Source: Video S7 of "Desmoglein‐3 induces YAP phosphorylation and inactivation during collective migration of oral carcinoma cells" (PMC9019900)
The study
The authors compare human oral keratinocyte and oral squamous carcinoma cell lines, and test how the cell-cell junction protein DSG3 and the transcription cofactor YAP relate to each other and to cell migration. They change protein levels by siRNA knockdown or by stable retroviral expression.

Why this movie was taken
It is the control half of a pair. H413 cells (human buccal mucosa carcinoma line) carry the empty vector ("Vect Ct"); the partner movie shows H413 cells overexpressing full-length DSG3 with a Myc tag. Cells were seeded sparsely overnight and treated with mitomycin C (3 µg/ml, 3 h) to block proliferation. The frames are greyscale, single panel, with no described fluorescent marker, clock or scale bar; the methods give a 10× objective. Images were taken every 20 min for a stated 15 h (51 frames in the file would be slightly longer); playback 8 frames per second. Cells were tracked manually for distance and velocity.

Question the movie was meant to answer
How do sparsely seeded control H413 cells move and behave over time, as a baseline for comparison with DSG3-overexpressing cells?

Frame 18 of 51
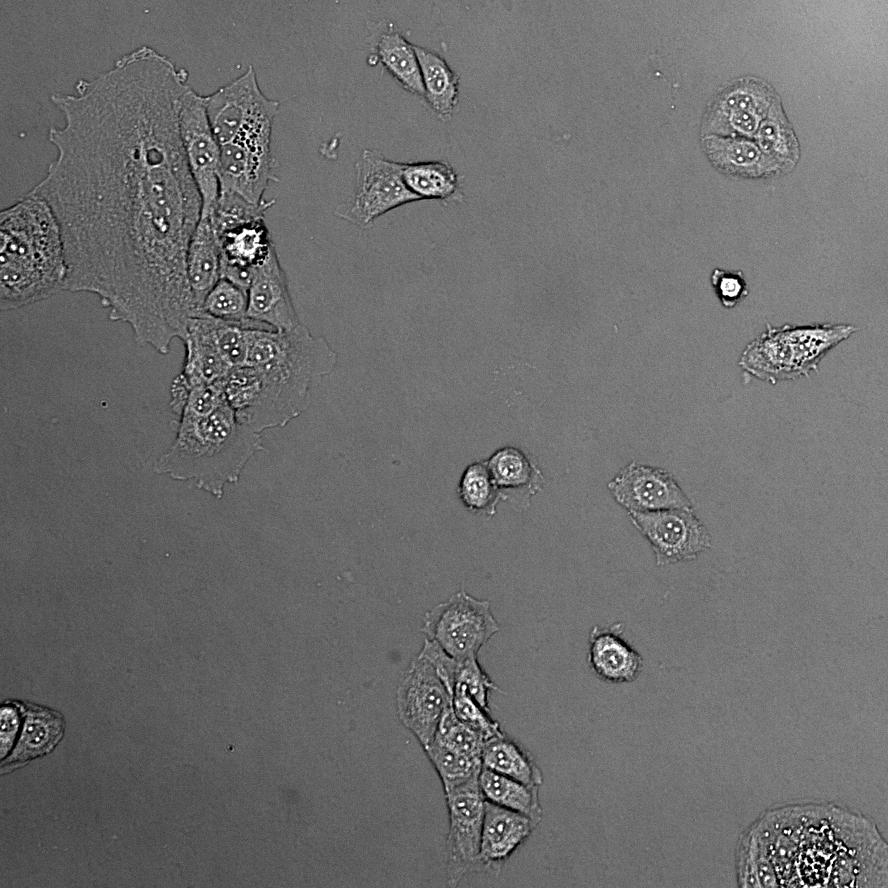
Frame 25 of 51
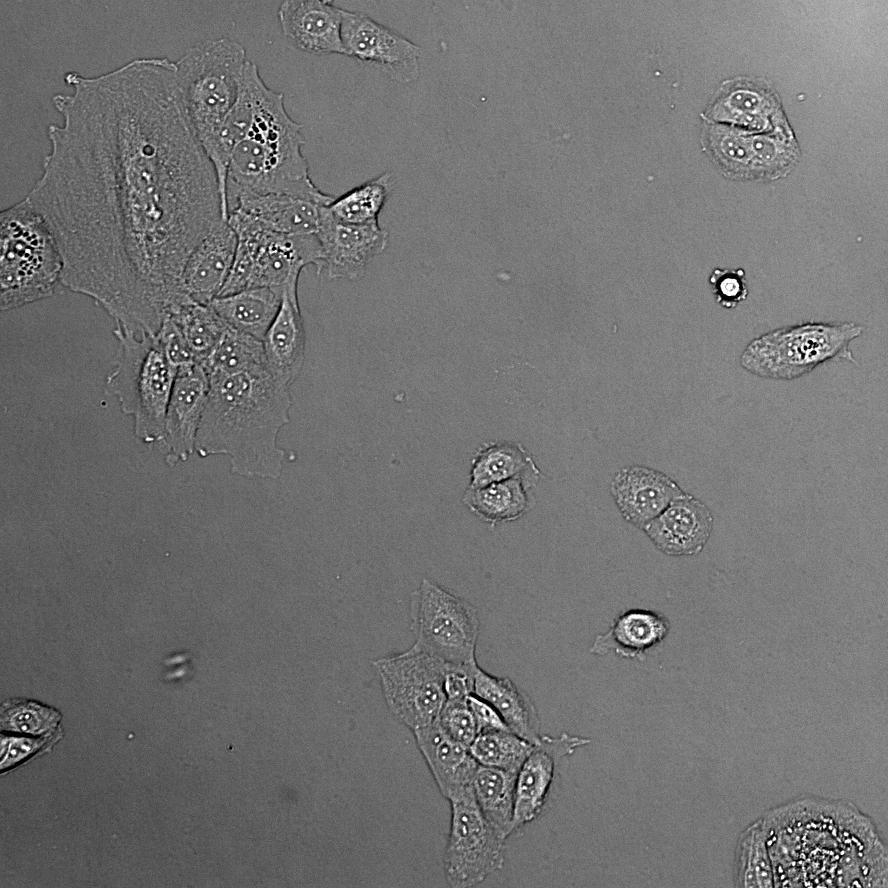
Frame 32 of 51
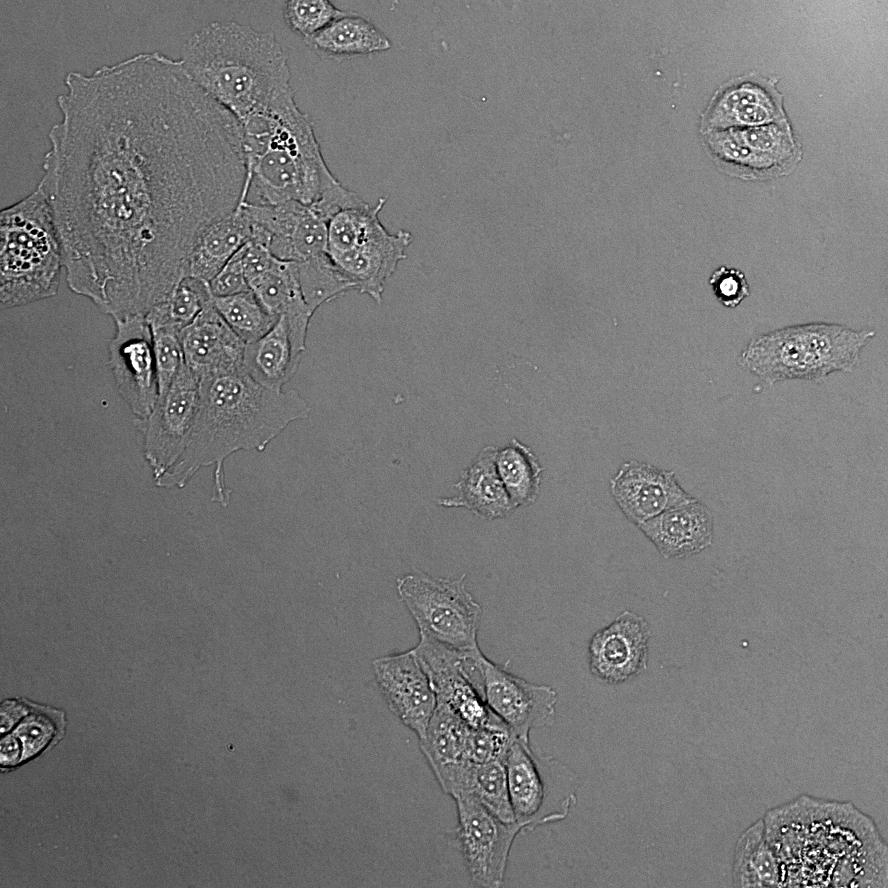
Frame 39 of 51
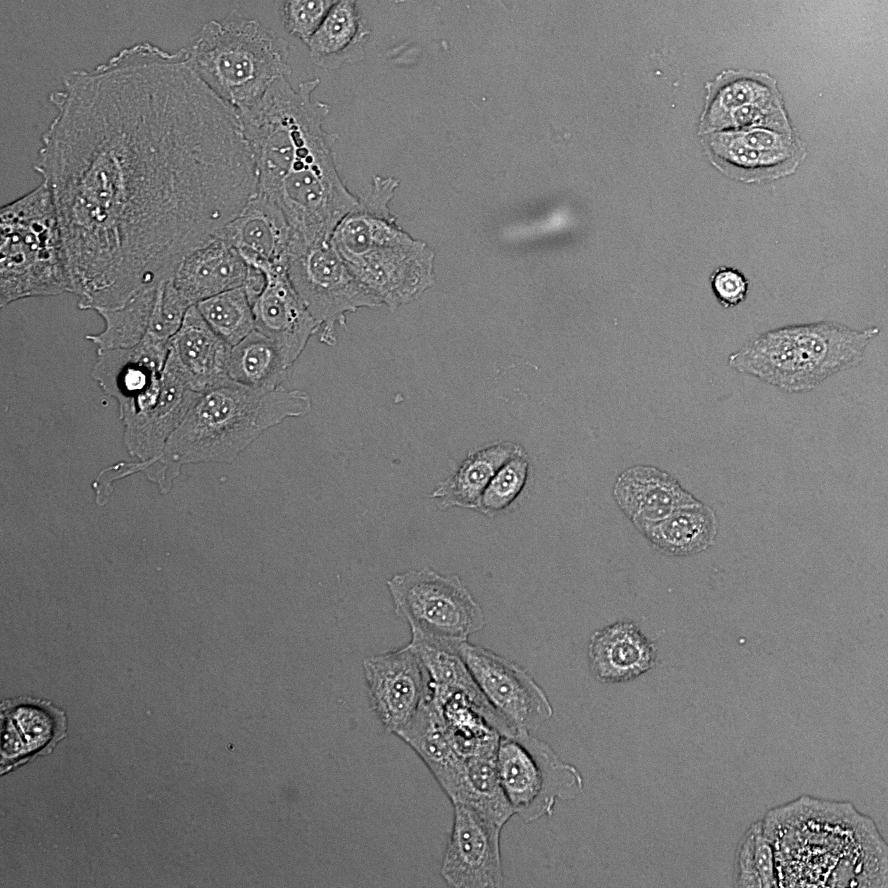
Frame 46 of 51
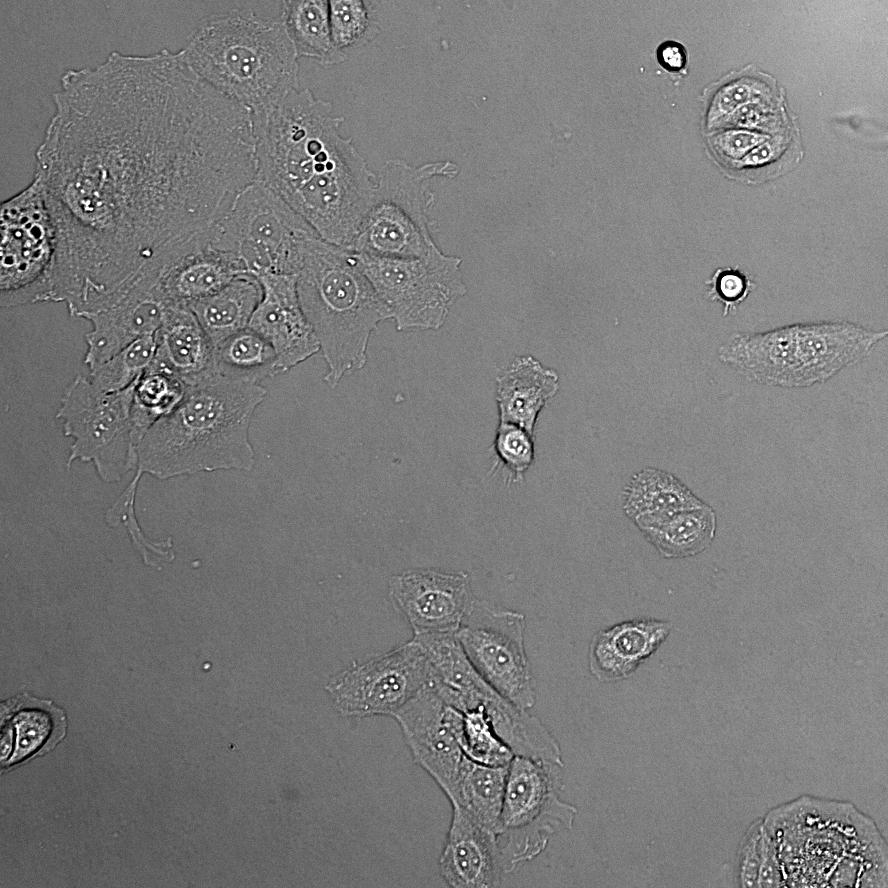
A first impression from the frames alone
The reunited sister doublet turns persistently in one direction, through most of a full circle. Seen: in frames 4-16 the line joining the two nuclei wobbles without net turning. After the sisters rejoin at about frame 18 it turns clockwise as displayed: lower-left/upper-right at 18, level at 21, vertical by 25, diagonal again at 28-33, level at 36-39, vertical at 43-46. If each step is the smallest possible rotation, the total is roughly 300 degrees by eye, with pauses (29-33, 36-39) and little sustained reversal, then a stop at 46-51. The notes describe separate pivots and a leader swap but not a shared handedness. Established: confined epithelial or endothelial doublets can rotate persistently. Here there is no confinement. Inference: the restored junction may couple two oppositely polarised cells into a rotor, which breaks down when one cell leads (45-46). One pair cannot show a chirality bias, and the image may be mirrored.

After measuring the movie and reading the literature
Some free oral cancer cell pairs slowly rotate
Two sister oral cancer cells that part and rejoin turn around each other through about five sixths of a circle in one direction; 4 of the 10 free pairs followed in three movies turn about 300 degrees or more, not all the same way, which matches the pair rotation already known in other cells.

What cannot be tested here comes first: why a pair turns. Polarity, junction proteins and forces were not imaged or perturbed, and contact alone is not the answer. Of 10 free pairs followed in three movies, 4 turn about 300 degrees or more in one direction and 6 do not. The focal sisters themselves were in contact soon after division without turning.

The first reader's observation is right. After an isolated H413 cell divides, its daughters stay together, stretch apart on a thin tether, separate, and meet again by frame 18. Before that the line between their nuclei wobbles within 44 degrees (P 0.50 against random signs). Afterwards hand-marked nuclei turn +304 degrees clockwise, as displayed, over frames 18-44, with a reversal of about 20 degrees at frames 30-32. An automated fit to the dark line between the cells gives +316 degrees over frames 19-44. No nuclear step exceeds 41 degrees, so the cells are not confused. Chance is unlikely but not excluded for this pair alone: P is 0.0001 per frame, 0.015-0.03 when thinned, and the pair was selected by eye. The turn ends as the upper cell spreads a broad front and the pair moves off.

Two companion movies strengthen it. In the DSG3 movie one pair turns 615 degrees clockwise and another 336 degrees in four hours, though that one is weak when thinned (P 0.13). In the H157 control movie one pair turns about 160 degrees clockwise and then about 865 degrees counterclockwise. Other pairs only wobble: net 2 degrees for the top pair in the focal movie and 50 degrees for the left DSG3 pair.

The interpretation is partly supported. A rotor of two oppositely directed cells is a reasonable inference. But a restored junction is not needed, since three rotators were joined from the start, and a DSG3 pair that newly met did not rotate. Direction is not shared, and three clockwise H413 pairs show no bias.

I found no mention or plot of pair rotation in the source paper where I looked; Fig. S7 plots paths, distance and speed. The phenomenon is known: unconfined MDA-MB-231 doublets almost invariably rotate with reversals (PMC8491951), and a paper known to me only by its cited title describes rotation of paired keratinocytes. What is left is a new case in oral carcinoma lines, with one pair seen through separation and rejoining.

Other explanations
1. Chance run of pivoting (about 12% for the focal pair): thinned P is 0.015-0.03 with selection, and 6 of 10 pairs only wobble. S8 upper pair is harder to dismiss (P 2.5e-5 at lag 3, 0.004 at lag 5); S8 second pair alone is weak when thinned (P 0.0005 per frame, 0.13 at lag 3).
2. Identity swap or undersampling (about 2%): all focal steps under 90 deg, nuclei and junction agree.
3. Stage or camera rotation (under 1%): a neighbouring pair in the same frames keeps its angle.
4. Intrinsic clockwise handedness as an added cause (about 8%): 3 of 3 H413 rotators clockwise is a two-sided P of 0.25; the H157 rotator turns mainly counterclockwise; mirroring of the display is unknown.
5. Division or mitomycin C: the S8 and S1 rotators do not divide while turning; mitomycin was used in every movie, so it cannot be tested.

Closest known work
PMC8491951 (passages opened), the nearest: unconfined MDA-MB-231 doublets almost invariably rotate; 57 tracked, period 305 +/- 371 min, abrupt reversals, position swapping; reproduced by self-propulsion plus adhesion. Same: free carcinoma doublets on plain 2D, long one-way runs and pauses. Differs: breast line, nearly all rotate there against 4 of 10 here. Left as new: oral carcinoma lines, and one pair followed through separation and rejoining.
Tate 2015, 'Rotation is the primary motion of paired human epidermal keratinocytes': reference title only, in PMC6904747 (opened); not read.
PMC9943890 (passages opened): free T84 colonies rotate, either direction equally likely; larger clusters.
Tanner 2012: as cited in PMC8491951, blocking E-cadherin stops breast doublet rotation; not opened.
PMC10259515 (search opening only): sibling hair-cell pairs rotate up to 180 deg in vivo.

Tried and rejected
Automated junction fits fail on the S7 right pair after about frame 28 and on the rounded S8 lower-left pair, so those two rest on the image sheets. The same fixed-centre fit does find the S8 upper pair turning (+625 deg). Shared handedness dropped: S1 pair goes mainly the other way. DSG3 dependence dropped: rotators occur in control H413, DSG3 H413 and H157. Restored junction as the cause dropped. Searches for the Tate paper failed.

